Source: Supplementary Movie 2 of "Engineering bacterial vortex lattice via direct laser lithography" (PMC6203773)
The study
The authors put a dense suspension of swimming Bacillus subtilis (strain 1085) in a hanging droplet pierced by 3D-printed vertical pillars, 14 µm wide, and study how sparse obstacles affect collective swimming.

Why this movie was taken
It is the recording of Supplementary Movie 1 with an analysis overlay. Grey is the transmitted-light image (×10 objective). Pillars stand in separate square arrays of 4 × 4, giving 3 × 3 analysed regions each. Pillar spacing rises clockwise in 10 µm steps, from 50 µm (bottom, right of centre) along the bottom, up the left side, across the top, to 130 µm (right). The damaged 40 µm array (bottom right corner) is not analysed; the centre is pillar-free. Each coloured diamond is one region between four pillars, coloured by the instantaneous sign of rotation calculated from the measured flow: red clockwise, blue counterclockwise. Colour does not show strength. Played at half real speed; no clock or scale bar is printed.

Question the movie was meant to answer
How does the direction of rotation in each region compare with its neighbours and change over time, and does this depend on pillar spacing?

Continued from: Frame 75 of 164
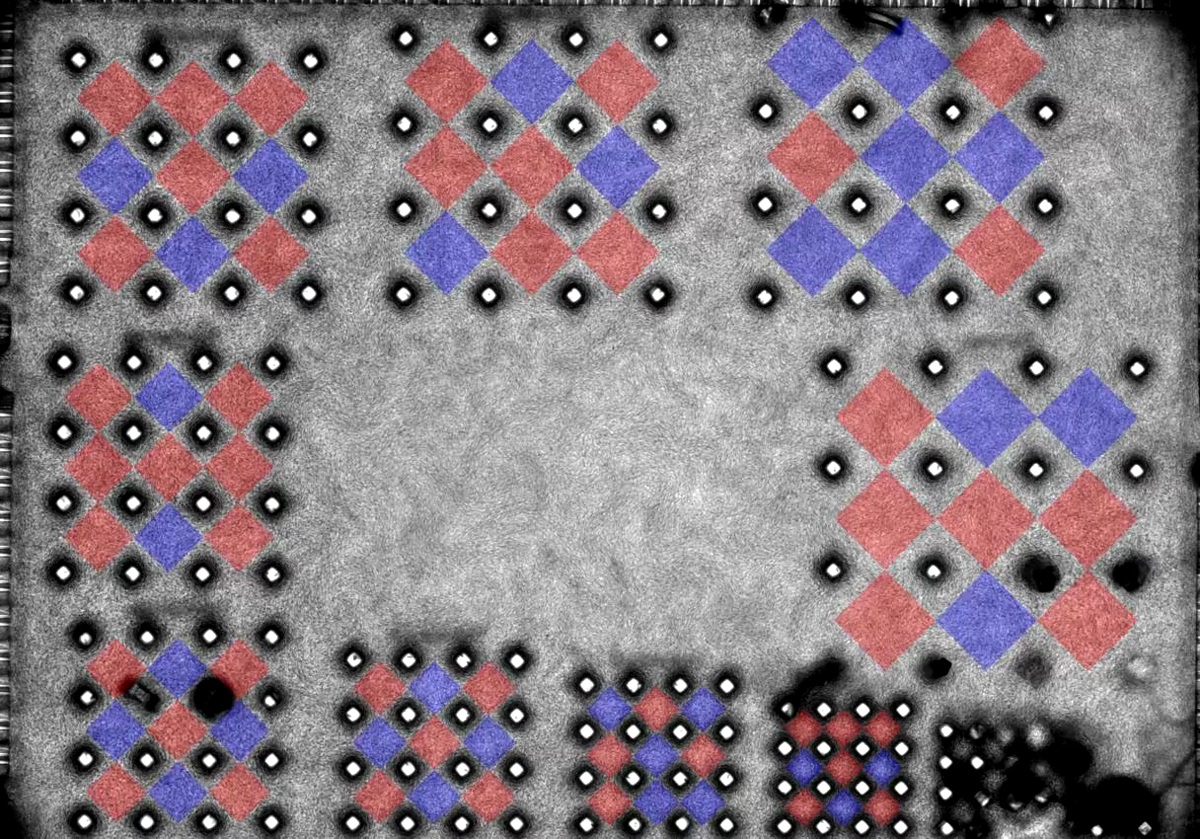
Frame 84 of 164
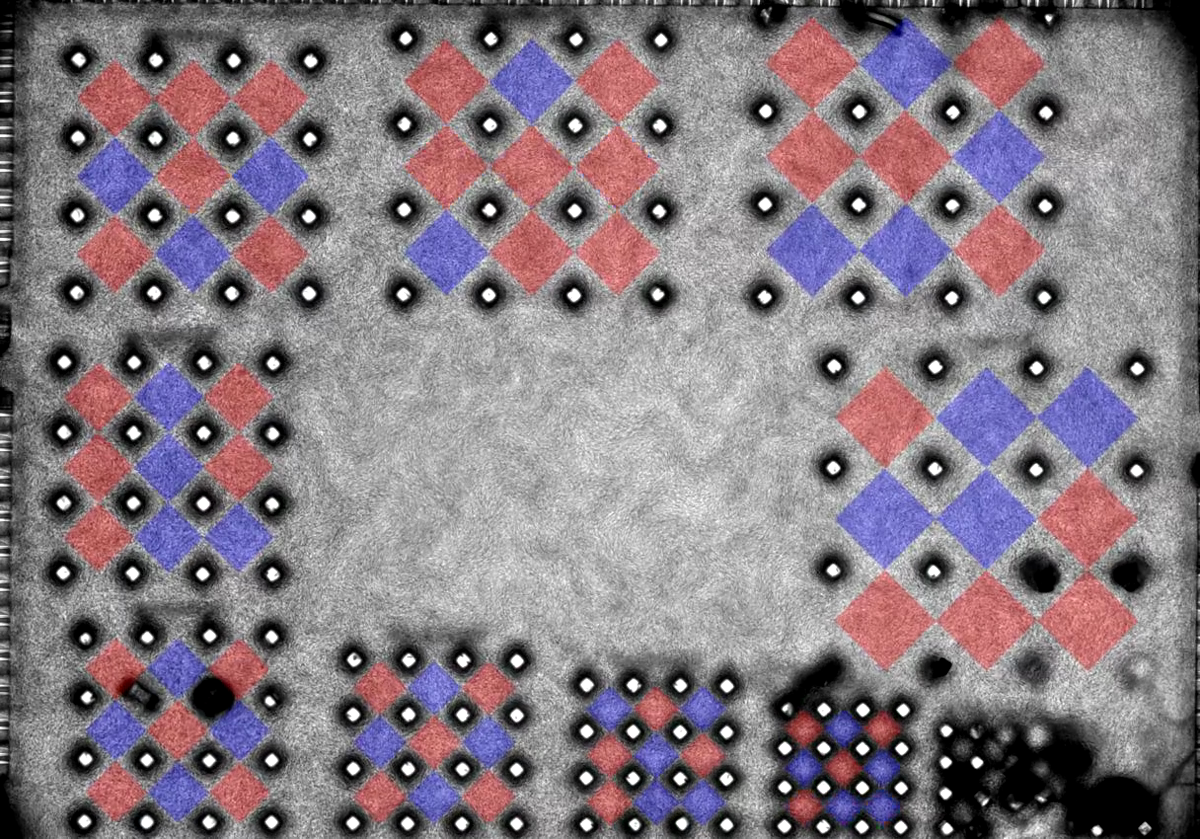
The swimming cells leave the 60, 70 and 80 µm arrays unchanged, with 70 and 80 µm still fully alternating and the out-of-step row persisting at 60 µm. At 90 µm the all-clockwise middle row, which I took as evidence that a mismatched pattern can last, gives way midway when its centre reverses; a corner follows. Each reversal swaps one set of same-handed contacts for an equal number of others, so neighbours probably gave those swirls no net push either way.

At 100 µm a corner swirl leaves the alternation briefly and returns, again ending one short of a checkerboard. That fits weak restoring coupling. At 130 µm three adjacent regions reverse in turn, perhaps as one roaming swirl disturbs each, and alternation declines. Two early reversals at 120 µm bring it within two regions of a checkerboard, while the middle row at 110 µm flickers.

At 50 µm the missing side region joins the alternation and, as two flickering corners settle, all nine regions alternate for two frames before a corner leaves. Complete alternation is thus reachable even in tight gaps, but the damped flow there does not hold it.

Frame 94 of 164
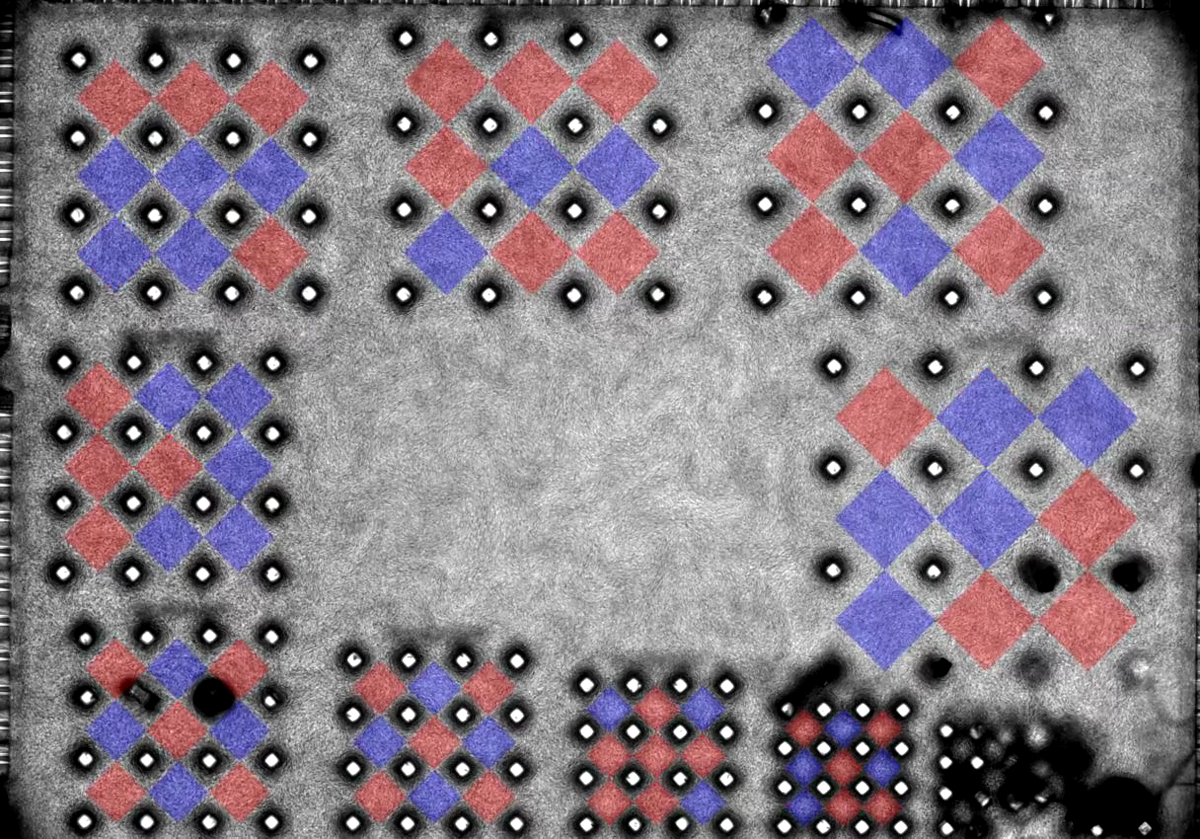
The swimming cells keep full alternation only at 70 and 80 µm, where no swirl reverses, while at 60 µm the order now loosens. There, the middle of the out-of-step row and the centre swirl reverse together; the centre recovers at once, leaving the array one region short of a checkerboard for three frames, then reverses again and ends matching all four neighbours. Coupling through the gaps cannot favour that. Flow between these tighter pillars is weak, about an eighth of the pillar-free speed, so fluctuations or a stream passing straight through the array probably tip the sign.

At 100 µm the centre leaves the near-checkerboard early and stays reversed, and a corner follows at the end. My reading of restoring coupling there therefore looks too strong.

At 90 µm three reversals leave the outer columns each turning uniformly, in opposite senses. At 110 µm two regions reverse lastingly while the centre and one side region flicker; two corners reverse at 120 µm and only one at 130 µm, without order forming. The 50 µm array also keeps changing, though its middle row still alternates.

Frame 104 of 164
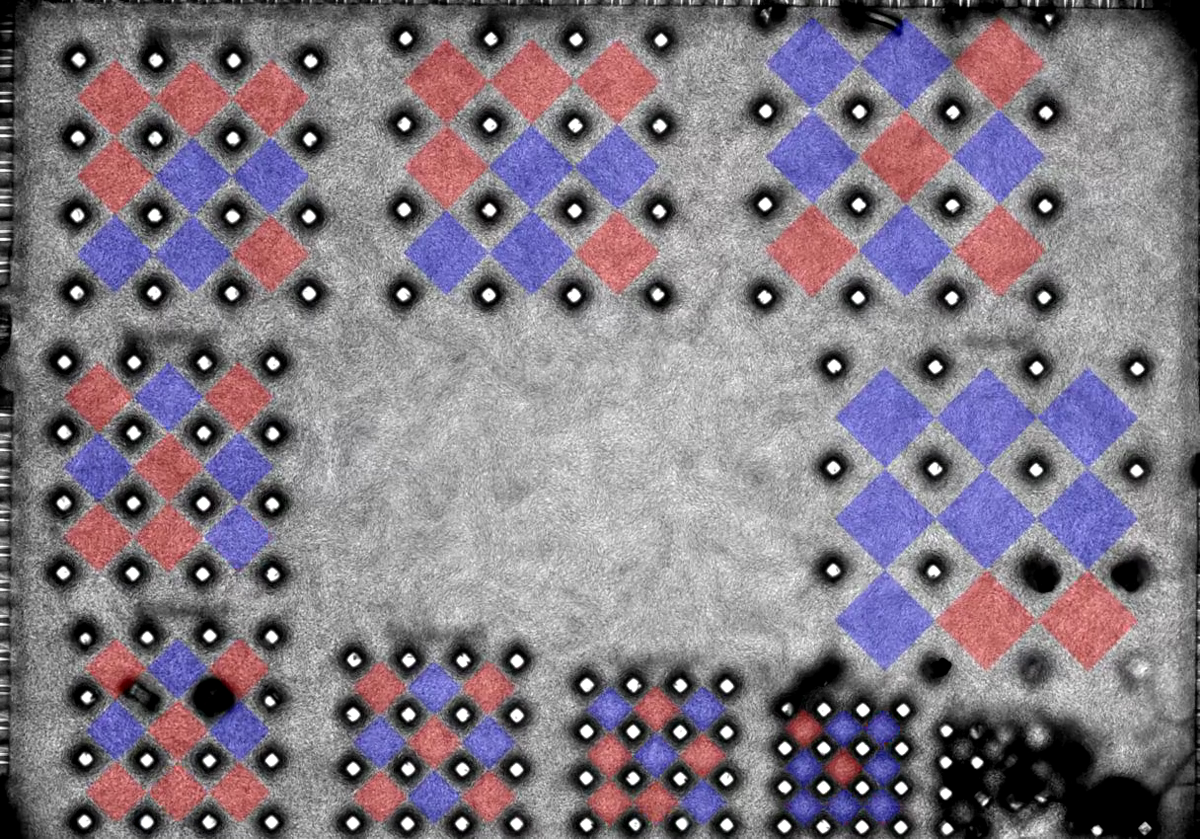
The swimming cells break the 80 µm checkerboard for the first time in these notes: at the very end, the middle swirl of an outer row reverses, so it now matches all three neighbours. Coupling through the gaps should oppose this, so a fluctuation probably overcame it; whether it recovers will show how strongly the order is held. The 70 µm array stays fully alternating.

At 60 µm the centre swirl reverses back late to oppose all four neighbours, leaving one corner out of step. My previous note therefore made too much of its loss, and the return fits restoring coupling.

Three late reversals at 90 µm restore alternation in two rows but not the third. At 120 µm the array ends one region short, yet its centre switched repeatedly, so this looks fleeting. At 100 and 110 µm single reversals build no order. The 50 and 130 µm arrays each end seven-ninths counterclockwise; since 50 µm earlier favoured clockwise, its handedness is not fixed.

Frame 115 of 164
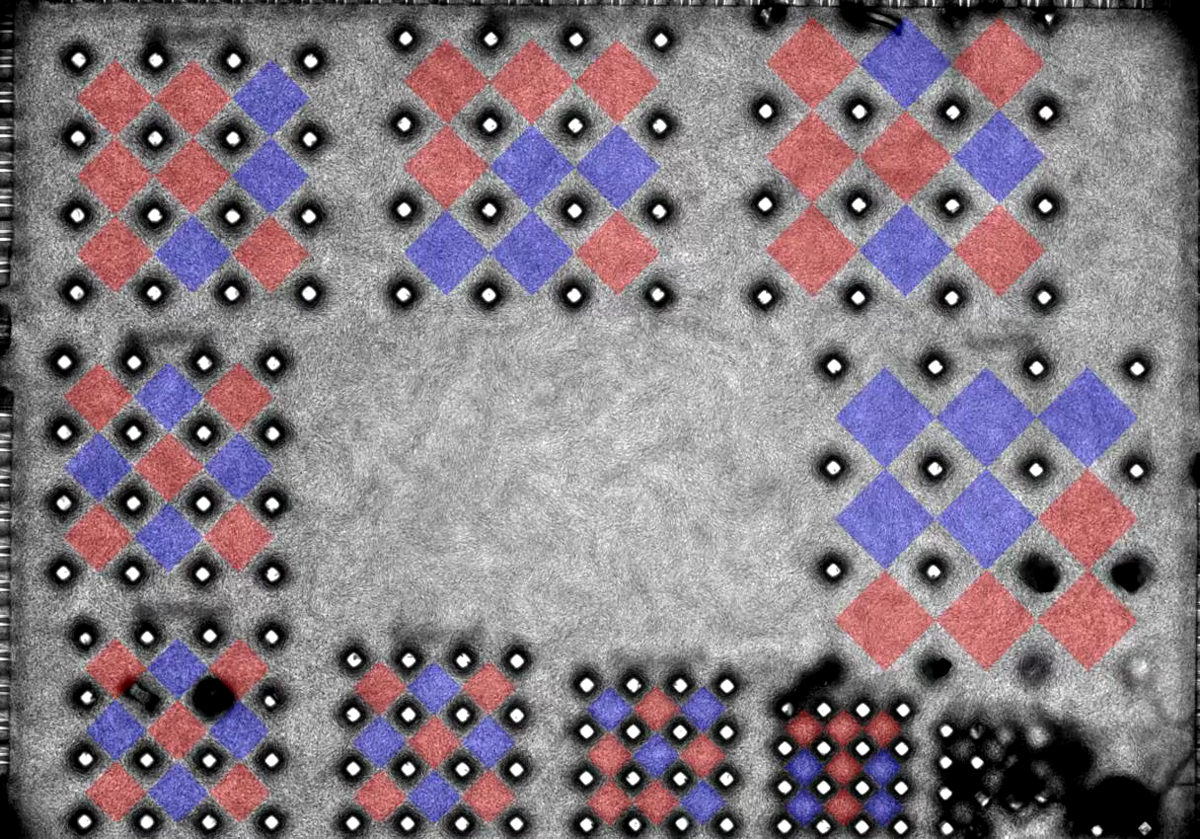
The swimming cells repair the 80 µm checkerboard: the side swirl that reversed at the end of the last interval turns back within three frames, flickers once, and from frame 109 opposes all three neighbours again. Its rotation stayed near zero throughout the slip and then strengthened, so it was a weakened swirl rather than a fully reversed one. Its return supports the idea that flow through the gaps restores alternation after a fluctuation. At 70 µm nothing reverses, and at 60 µm one corner remains out of step.

At 90 µm an outer corner reverses, then the side region beside it, and all nine swirls alternate for the first time in these notes. Order there is evidently reachable, but past slips make its durability uncertain.

A checkerboard alone is not proof of locking: at 120 µm a corner reversal completes one, but a side region soon breaks it. At 100 µm three reversals build no alternation, 110 µm keeps its mixed pattern, and at 130 µm two reversals leave two same-handed blocks. At 50 µm the middle column becomes uniformly clockwise, so matched neighbours still arise in tight gaps.

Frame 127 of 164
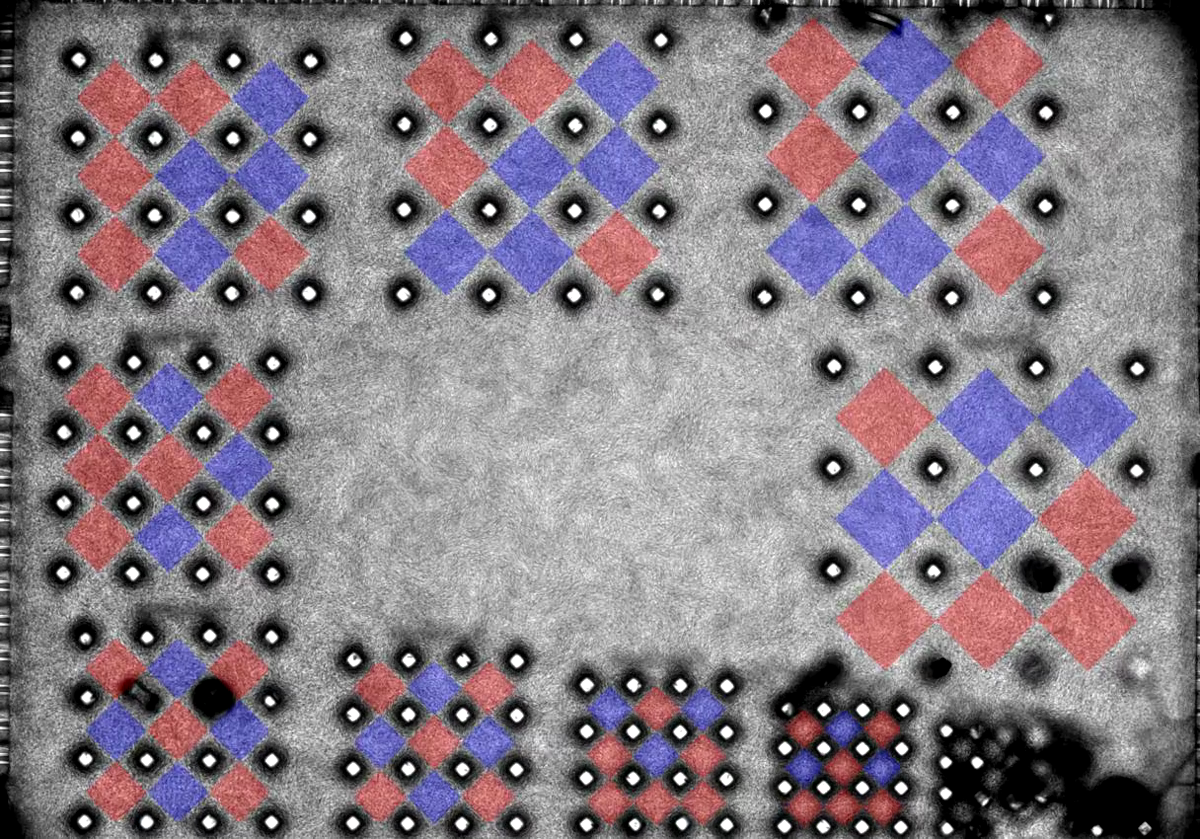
The swimming cells lose the complete checkerboard at 90 µm about midway, after ten frames, when one side swirl reverses to match all three neighbours and stays that way. The equivalent slip at 80 µm hovered near zero and was repaired within about five frames; this one has already lasted longer and its reversed rotation is gaining strength, so order at 90 µm is easier to break. At 70 and 80 µm all nine swirls hold their direction.

At 60 µm the second end corner turns against the pattern, recreating the all-clockwise outer row seen early on. Because that corner had opposed both neighbours, gap coupling cannot explain its reversal; a fluctuation, or flow along the array's outer edge, probably overcame it.

At 120 µm the centre and then a corner reverse, leaving the array three regions short of a checkerboard. The centre reverses lastingly at 100 µm, a corner flickers at 110 µm, and one turns only at the end at 130 µm. At 50 µm the cells finish one region short, but reversals remain frequent there.

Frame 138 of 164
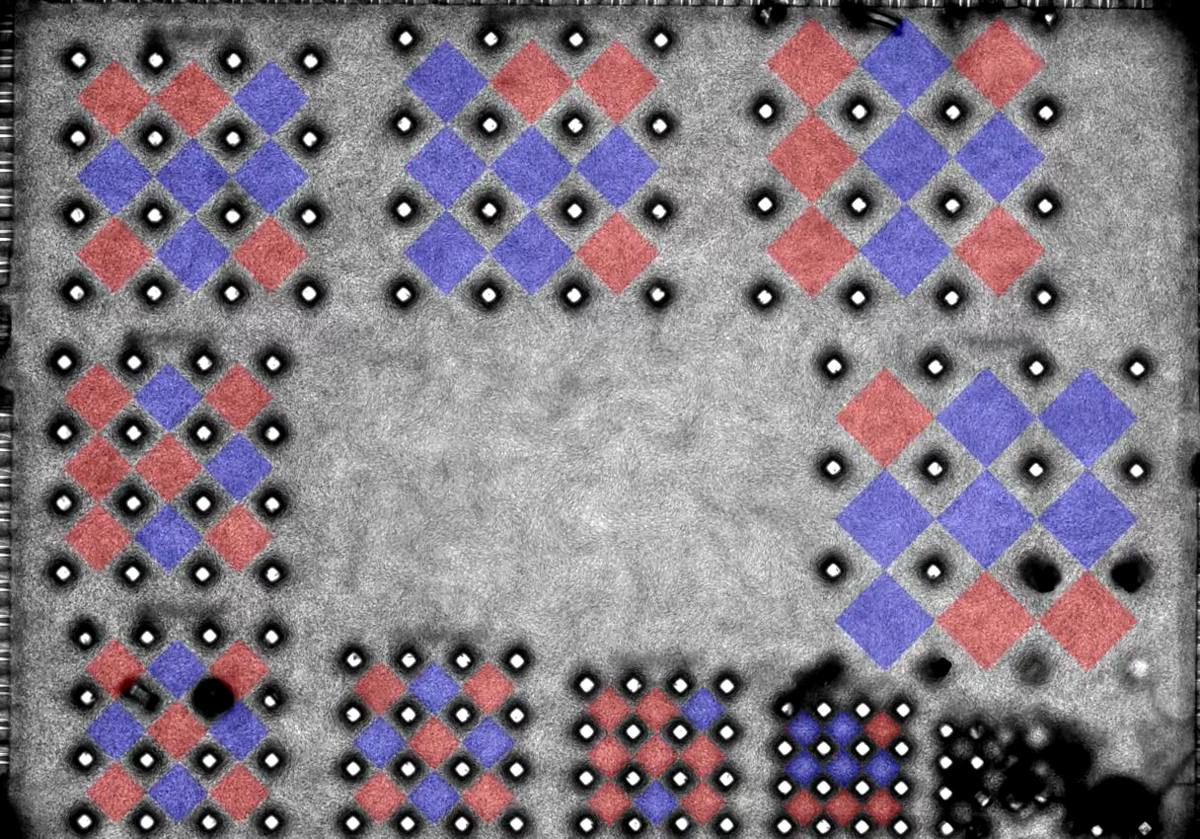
The swimming cells lose most of their alternation at 60 µm, while 70 and 80 µm run through the interval without a reversal. The middle of the out-of-step row reverses first to match the centre swirl; a corner of the opposite row then turns clockwise, and the centre follows. Seven of nine regions end clockwise, but the centre has switched back twice on the way, so its sign is not settled. Gap coupling may explain the centre turning against that row, but not its matching three other neighbours. Its rotation is close to zero here, so small fluctuations are probably enough to tip it. More swirls are lost than in the earlier centre slip, so 60 µm is less secure than its long quiet spells suggested.

At 90 µm the mismatched side swirl stays put, unlike the slip repaired at 80 µm. At 130 µm counterclockwise rotation spreads through three regions in turn before one corner returns. At 110 µm one corner flickers and two other regions reverse, and single reversals follow at 100 and 120 µm; no checkerboard forms. Two late corner and centre reversals at 50 µm leave two rows largely counterclockwise above a clockwise one, ending the long alternation of the middle row.

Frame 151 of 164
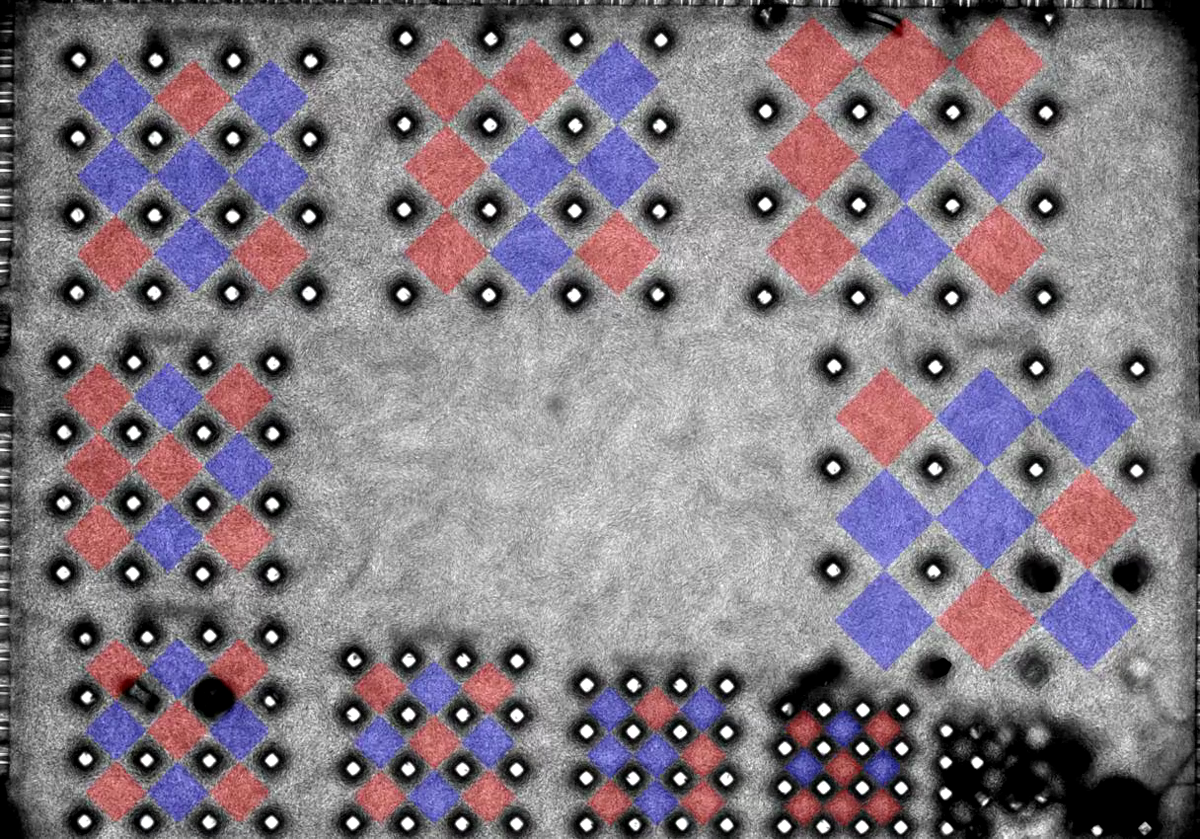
The swimming cells partly rebuild the alternation at 60 µm while 70 and 80 µm hold without a reversal. In the first frames the flickering centre at 60 µm settles counterclockwise and the lost corner follows, so the upper two rows briefly alternate above the out-of-step row. Almost at once a side region reverses to match two of its three neighbours and stays that way, so the recovery is incomplete. The centre's return fits restoring coupling, but a swirl this weak could also have drifted back by chance.

At 90 µm no swirl changes: the mismatched side region persists, so a defect there can be long-lived.

At 130 µm a corner reverses, then the side region beside it, which ends opposing all three neighbours. This could be local coupling, or one roaming swirl passing. Late reversals at 110 µm leave one outer column all clockwise, one at 120 µm makes a row all clockwise, and 100 µm stays mixed. At 50 µm several late reversals leave one region short of a checkerboard, an approach that has repeatedly proved fleeting.

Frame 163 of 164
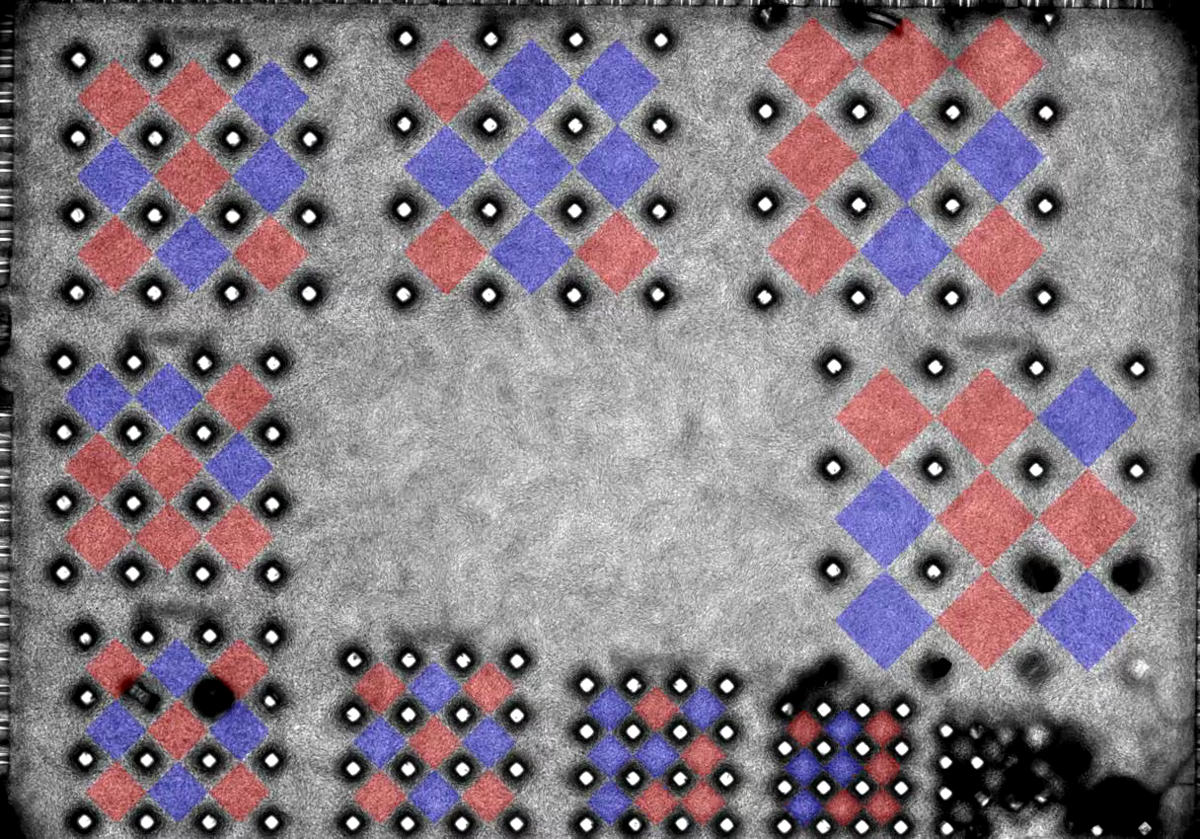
The swimming cells keep every swirl at 70 and 80 µm in alternation to the end. Since the corner at 70 µm reversed early on, the only slip noted at these spacings is the side swirl repaired at 80 µm. Coupling through the gaps is probably strongest where the spacing matches the swirl size the cells form unaided, though this is one array per spacing.

At 90 µm order erodes further: a corner beside the mismatched side region reverses midway, trading one same-handed contact for another. A side swirl across the array then turns to match all three neighbours, recovers briefly and turns again at the end. Coupling should oppose this, and the brief recovery leaves it unclear whether the reversal will last.

At 60 µm one end of the out-of-step row flickers into phase, and the middle of that row joins it only in the last frame. The array is still two regions short and has one opposed contact fewer than before, suggesting a shifted defect rather than repair.

At 50 µm the near-checkerboard dissolves. The centre reverses early at 100 µm and late at 130 µm, and two regions turn only at the end at 110 µm; 120 µm is unchanged but mixed, so steadiness alone is not order.

